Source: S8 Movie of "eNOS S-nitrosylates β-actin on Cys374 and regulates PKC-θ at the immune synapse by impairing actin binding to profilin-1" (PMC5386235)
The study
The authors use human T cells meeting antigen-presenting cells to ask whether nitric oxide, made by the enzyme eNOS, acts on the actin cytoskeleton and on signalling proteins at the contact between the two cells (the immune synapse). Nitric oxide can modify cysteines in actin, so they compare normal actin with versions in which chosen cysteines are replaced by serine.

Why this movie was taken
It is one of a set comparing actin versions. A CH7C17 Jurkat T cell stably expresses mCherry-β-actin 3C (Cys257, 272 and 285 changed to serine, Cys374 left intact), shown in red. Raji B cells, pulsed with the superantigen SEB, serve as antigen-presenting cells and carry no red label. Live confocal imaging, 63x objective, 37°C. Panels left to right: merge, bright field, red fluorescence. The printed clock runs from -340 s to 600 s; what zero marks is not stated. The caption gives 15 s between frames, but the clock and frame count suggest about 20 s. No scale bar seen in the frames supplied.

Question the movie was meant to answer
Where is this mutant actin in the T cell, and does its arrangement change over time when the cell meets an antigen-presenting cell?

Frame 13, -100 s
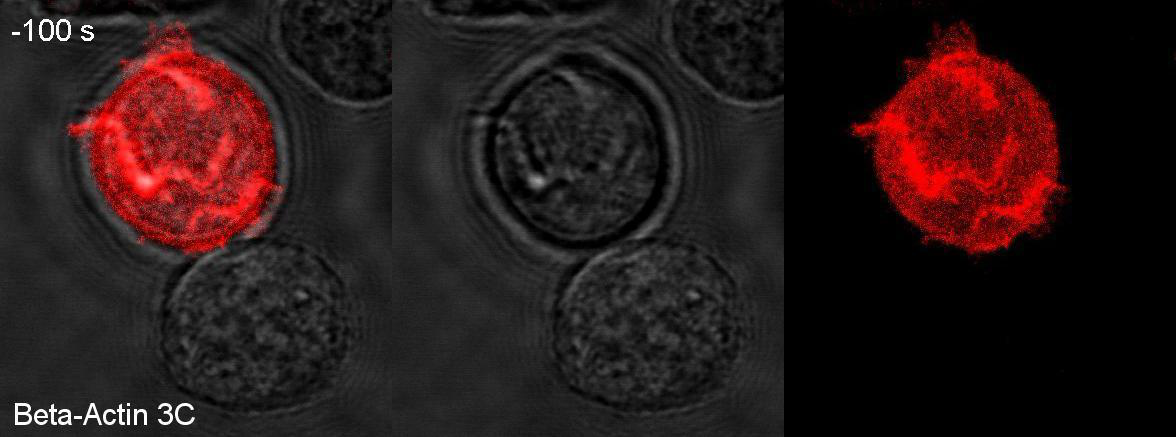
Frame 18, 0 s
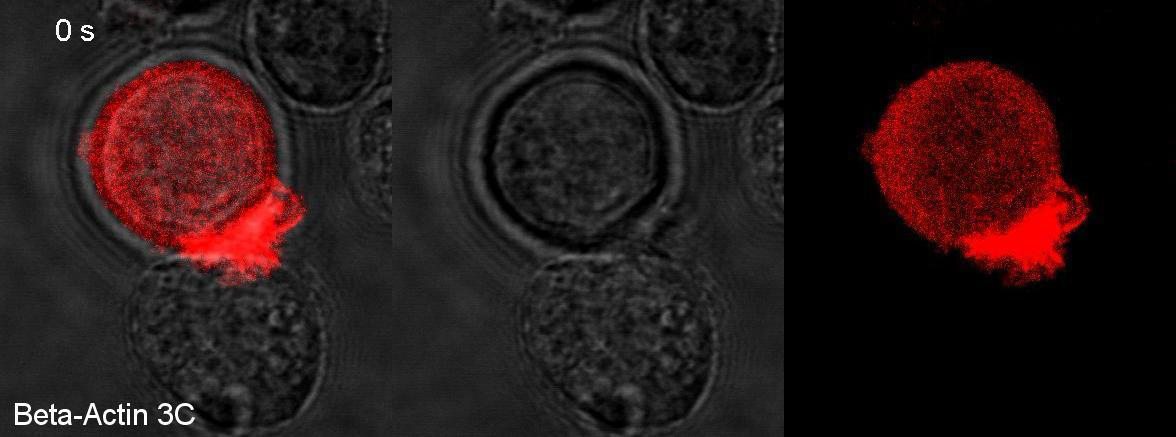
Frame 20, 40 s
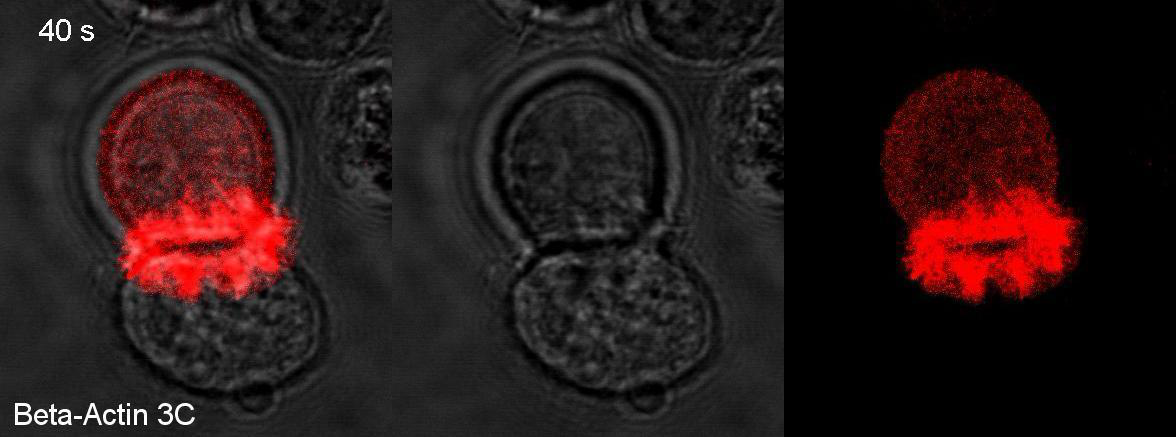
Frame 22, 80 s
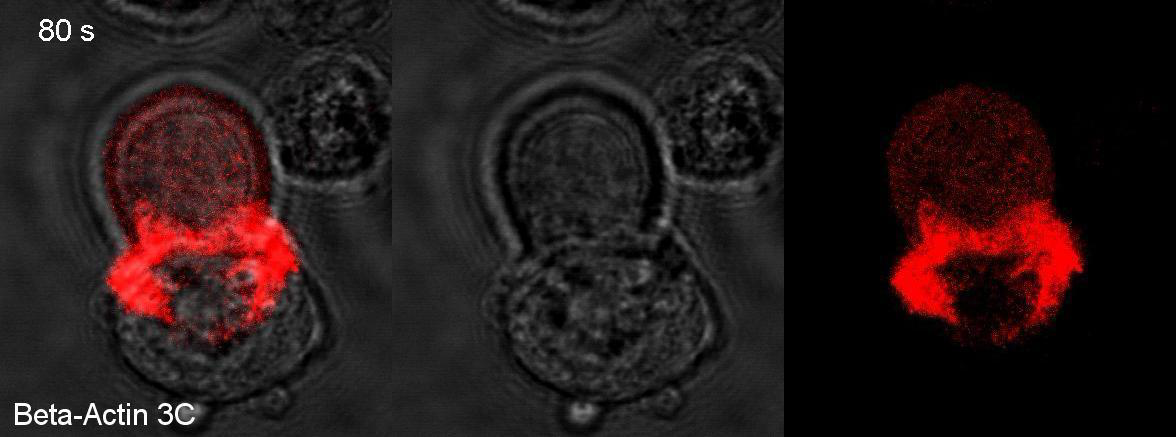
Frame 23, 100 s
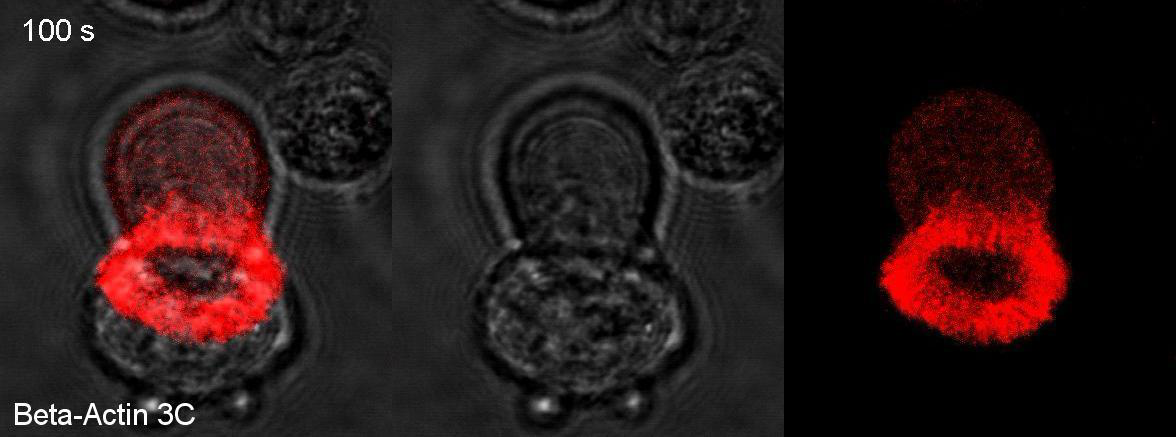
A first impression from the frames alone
The synapse starts at one edge of the contact, from a flank protrusion that folds onto the Raji cell. Seen: the existing narrow contact does not light up at its middle. A spike stands on the adjacent flank at -80 and -60 s. A faint veil links that flank to a bright focus at the contact edge at -20 s, a looped, ragged sheet occupies this side at 0 s, and actin spans most of the contact by 20 s. Inference: an exploratory protrusion, rather than the passive touching surface, may have made the productive receptor engagement, with assembly then spreading sideways. This could also explain the long delay. Known: T cell microvilli and lamellae can sample antigen.

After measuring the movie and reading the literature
T cell synapse actin starts off-centre, once
In one T cell, after about three minutes of touching a partner cell, the actin build-up began off-centre on the side of the contact nearest a small surface ruffle and then spread across it within a minute; whether the ruffle caused this is untested.

The tests that would settle the mechanism, volume imaging, a signalling reporter and many onsets, cannot be run on these movies. What follows is one cell and one event.

This T cell spends its first minutes making spikes and ridges that wander all round it. A Raji cell settles against it at about -220 to -200 s, yet strong actin recruitment waits until about 0 s. The first reader proposed that the synapse then began at one edge, from a flank protrusion folding onto the Raji cell.

An off-centre start is seen. A small patch appears at -40 s; at -20 s it is a bright spot at 53-69 degrees, while the line to the Raji cell is roughly 74-78 degrees. The bright area grows about sixfold by 0 s, mostly on that side, and its far edge reaches 114 degrees by 20 s and 124 by 40 s. The body dims meanwhile, so actin is redistributed.

Several measurements speak against the stronger reading. The spike stays at 0-24 degrees while the spot is a separate patch, joined only by a faint veil, so folding is not shown. Contact width was not measured, and the dimmer part of the patch reaches the contact axis at -20 s, so 'rim' is uncertain. Weak patches lie near the contact middle at -60 and -40 s. Foci at -200 and -120 s touched the Raji cell and vanished, so two of three contact foci failed. A bigger spike stood on the opposite flank.

Only one other movie tests an off-centre start in an older contact. Wild-type S7 waits about 260 s after a ruffle overlaps the Raji cell, then bursts on the side nearest its ruffling pole, judged by eye. The wait is therefore not confined to this mutant. In wild-type S6 microspikes make the first contact and the burst follows there. C374S S9 shows no burst; S1 and S2 begin too late.

The likeliest account is ordinary: a local patch becomes productive and a lamellipodium spreads from it. Whether the veil triggered this, or was an early output of signalling at the old contact, is untested; a tilted interface or chance alignment is possible.

Fig 9C prints the key frame as its '0 s', and the text says filopodia and microspikes reorganize into the distal ring, without describing the off-centre start in the passages found. Protrusion-led initiation is already measured in CAR-T cells and seen in killer T cells. Left as new is one cell's sequence of failed foci, then a one-sided start.

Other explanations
Probabilities overlap; rivals can combine.
1. The focus and veil are output, not cause: signalling began at the old contact. For: weak patches near the contact middle at -60/-40 s; the focus patch reaches the axis by -20 s; the spike does not reach Raji first. Against: those middle patches are near body-edge level and the strong rise is one-sided. About 0.35.
2. Hidden start in z or a tilted interface. For: single view, surface ridges visible across the body, interface later turns partly en face. Against: one-sided sheet at 0 s that then travels. About 0.3.
3. Raji rolling presents a fresh patch. For: it moves under the T cell before onset. Against: nothing decisive. About 0.15.
4. Chance alignment with one of many spikes. For: spikes at several angles. Against: continuous faint veil toward the focus. About 0.3.
5. 3C-specific delay. Against: WT S7 waits about 260 s. About 0.05; n = 1 each, so rates cannot be compared.
6. Bleaching, drift, display: rejected; local brightening with body dimming and a stable cell centre.

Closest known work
Nearest: PMC13187322 (passages opened). First contact usually on actin-rich protrusions; receptor clustering at 4 s there versus 30 s on body membrane; ZAP-70 follows; protrusions collapse into a flat synapse; body contacts also signal. Same: protrusion-led start. Differs: CAR-T cells, no long passive contact first, and it has the reporters this movie lacks. PMC12265740 is its preprint (abstract only).
PMC4448150 (passages opened): killer T cells meet targets with leading-edge projections, actin fills the interface, then a peripheral ring within 1 min. Differs: no passive wait or sweep from one side in the passages read.
PMC3890291 (passages opened): GFP-actin Jurkat with SEE-Raji, actin soon after contact and a lamellipod over the Raji cell. Same system; no off-centre start in the passages read.
PMC8222282, PMC10036606: not opened; abstracts only, microvillar contacts trigger signalling.
Left as new: only the sequence in one cell of a long contact with two vanished foci, then an off-centre start and sweep.

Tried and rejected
Folding tested by angle: not supported, the spike base stays while a separate focus lights. 'Any actin-rich touch triggers': rejected, 2 of 3 contact foci here vanished, and ruffle overlap in S7 did not trigger at once. 3C-only delay: not supported, WT S7 waits too. Circle fits of the Raji cell were poor in several frames (impossible gaps at -20 and 0 s), so the axis, and any off-axis angle, is rough. First script failed on an import. Nine-search budget use: seven literature searches plus two later ones; those on leading-edge sensitivity and APC contact gave nothing closer.

